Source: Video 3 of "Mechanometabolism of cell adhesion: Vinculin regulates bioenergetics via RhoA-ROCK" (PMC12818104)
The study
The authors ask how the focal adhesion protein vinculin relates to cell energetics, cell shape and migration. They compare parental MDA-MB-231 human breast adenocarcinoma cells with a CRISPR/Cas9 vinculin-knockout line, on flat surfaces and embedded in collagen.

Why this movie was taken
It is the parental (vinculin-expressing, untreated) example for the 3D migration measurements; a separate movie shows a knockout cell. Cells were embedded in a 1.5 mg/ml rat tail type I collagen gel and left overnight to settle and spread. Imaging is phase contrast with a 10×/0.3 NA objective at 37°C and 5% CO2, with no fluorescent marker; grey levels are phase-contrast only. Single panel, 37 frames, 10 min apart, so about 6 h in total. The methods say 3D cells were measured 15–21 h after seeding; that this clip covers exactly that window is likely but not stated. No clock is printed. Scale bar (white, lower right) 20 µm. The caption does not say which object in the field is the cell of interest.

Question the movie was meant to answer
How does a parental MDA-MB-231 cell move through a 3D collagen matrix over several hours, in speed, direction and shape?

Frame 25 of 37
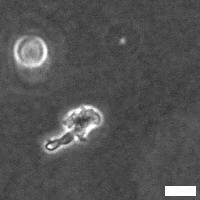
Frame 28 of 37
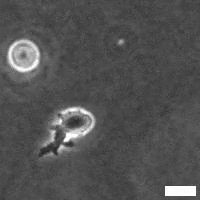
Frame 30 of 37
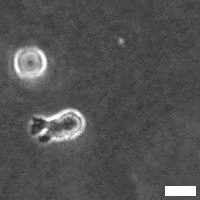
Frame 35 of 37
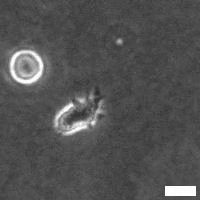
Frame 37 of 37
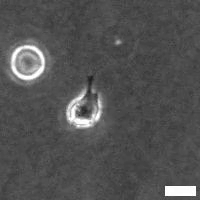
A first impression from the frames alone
The cell's largest step retraces its own earlier path. Seen: after reversing, the body moves in one 10 min step (frames 34-35) from its farthest point back over ground it had crossed about 80-100 min earlier. By eye, the frame 35 body lies within a few µm of its frame 26-28 positions, and the new front points along the same oblique axis as the frame 23-28 advance. The notes link this jump only to tail release. Established: invading cells can widen collagen tracks by proteolysis or align fibres, and later movement along such tracks meets less resistance. Inference: the cell may have left a low-resistance track, so matrix memory, as well as tail release, could set both the reversal axis and the speed. A single return is weak evidence.

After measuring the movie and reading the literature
Cell's big backward jump: probably rear release
One breast cancer cell in a collagen gel made its longest 10-minute move back over ground it had recently covered while its stretched rear let go, and this single clip cannot tell whether an old track in the gel also helped.

The test that would settle this, release steps onto old against new ground in many cells, cannot be run here. There is one parental 3D cell, and it gives five release-type steps onto mostly revisited ground and one onto new ground (medians 8.0 and 3.3 µm). That leans towards the first reader's idea of matrix memory but is too few to judge, and recoil of a protruding cell returns its body to ground it already held.

The jump itself is real. Between frames 34 and 35 the body moves 15.0 µm (12.7 µm unregistered), the largest of 36 steps, against a median of 4.4 µm. It runs within 3-5° of the reversed outward axis, and about 90% of the new body area had been occupied before. It is not an exact retrace: the nearest earlier centre is 6.2 µm away, frames 26-28 are 7.4 to more than 10 µm away, and the return is offset 5-6 µm to one side. For a cell about 25 µm wide, 14% of random directions and 21% of shuffled tracks return as closely.

What the outline shows is stretch, then release. The front advances 11 µm while the rear is held; then the rear comes in 16 µm. In the one parental 2D movie, with no gel, the largest step (14.9 µm) likewise comes when a 91 µm long cell shortens to 47 µm, onto 12% revisited ground. A jump of this size therefore does not require an old track. Release is not shown as a general rule, though: over the main clip shortening does not predict long steps (rho -0.33, p = 0.05, the wrong sign).

Over all steps, old ground gives no advantage: medians 4.1 µm on old (17) and 5.4 µm on new ground (18), rho -0.08. Power for a 50% gain is only 59%. The knockout clip shows rho -0.01, with slightly longer steps on old ground (4.7 against 3.5 µm) under an unvalidated registration.

So the movement of the edges is seen; the cause of the axis and of the release is untested. Rear release in a milling cell is the likeliest account (about 75%), a self-made track about 14%. The source paper plots doubling-back tracks in Fig. 2K without discussing retracing in the passages read. Rapid rear retraction in 3D (PMC6863396), back-and-forth movement in 3D matrix (PMC9395190) and footprint memory on patterns (PMC8257581) are already published; this single event adds no new mechanism.

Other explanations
1. Low-resistance collagen track or aligned fibres left by the cell (about 14%). For: axis within 3-5° of the outward path; 5 of 6 release-type steps, and all three longest steps, on old ground. Against: no whole-clip advantage, 5-6 µm offset, axis left by frame 37. The release count is also confounded: recoil after a long protrusion (for example 15→16) necessarily returns a body to ground it held (inference). No trail is seen in vacated gel (mean -0.66 before, -0.61 after), but that test had no positive control.

2. Pre-existing fibre direction guides both ways without memory (about 8%). For: collinear out and back. Collagen not imaged.

3. Adhesive footprint attracting the cell back at the edge of visited ground (about 2%). One reversal cannot test it.

4. Stage jitter or segmentation (about 1%). Largest with or without registration, and by whole-cell or body mask.

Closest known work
Nearest for the favoured reading: PMC6863396 (passages read), rapid rear retraction of cancer cells in 3D matrix through low membrane tension, caveolae and RhoA. Same kind of rear translocation; different cells (mainly A2780) and matrix, no reversal.
PMC9395190 (passages read): fibroblasts in cell-derived matrix, some moving back and forth about a central position with protrusion/retraction cycles at both ends. Same back-and-forth; different cells.
Nearest for the memory reading: PMC8257581 (passages read): MDCK cells on 1D/2D patterns leave footprints that draw them back, and move faster on conditioned ground. Same path-memory idea; not 3D collagen.
PMC10729874 (passages read): same group and cell line; speed memory held in the cell after moulded collagen microtracks.
Left as new: only this one instance in this line; no new mechanism.
PMC4643399 and PMC4589685: listing only, not opened.

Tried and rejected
My first draft called the track idea unsupported from the all-step comparison alone. The matched release comparison leans the other way with 5 against 1 events, and the all-step test has low power, so the verdict is now "cannot tell".
The 23 µm 2D step used a mask that missed the lamella; with the fuller mask it is 14.9 µm, still the largest. That mask picks up a background mark in some later frames (such as 24 and 31).
KO registration by background correlation was tried: KO largest step 12.7 µm, median 4.3 µm, rho -0.01; medians 4.7 µm on old (n = 26) and 3.5 µm on new ground (n = 9), leaning towards the track idea. In the main movie the same method agreed only weakly with the bead (r about 0.3), so it is not validated; the unregistered KO result was rho 0.03.
Visible trail in vacated gel: none, no positive control. First bead tracker failed, replaced. Searches for the zyxin 3D-oscillation, 3D random-walk and MT1-MMP microtrack originals did not find them.

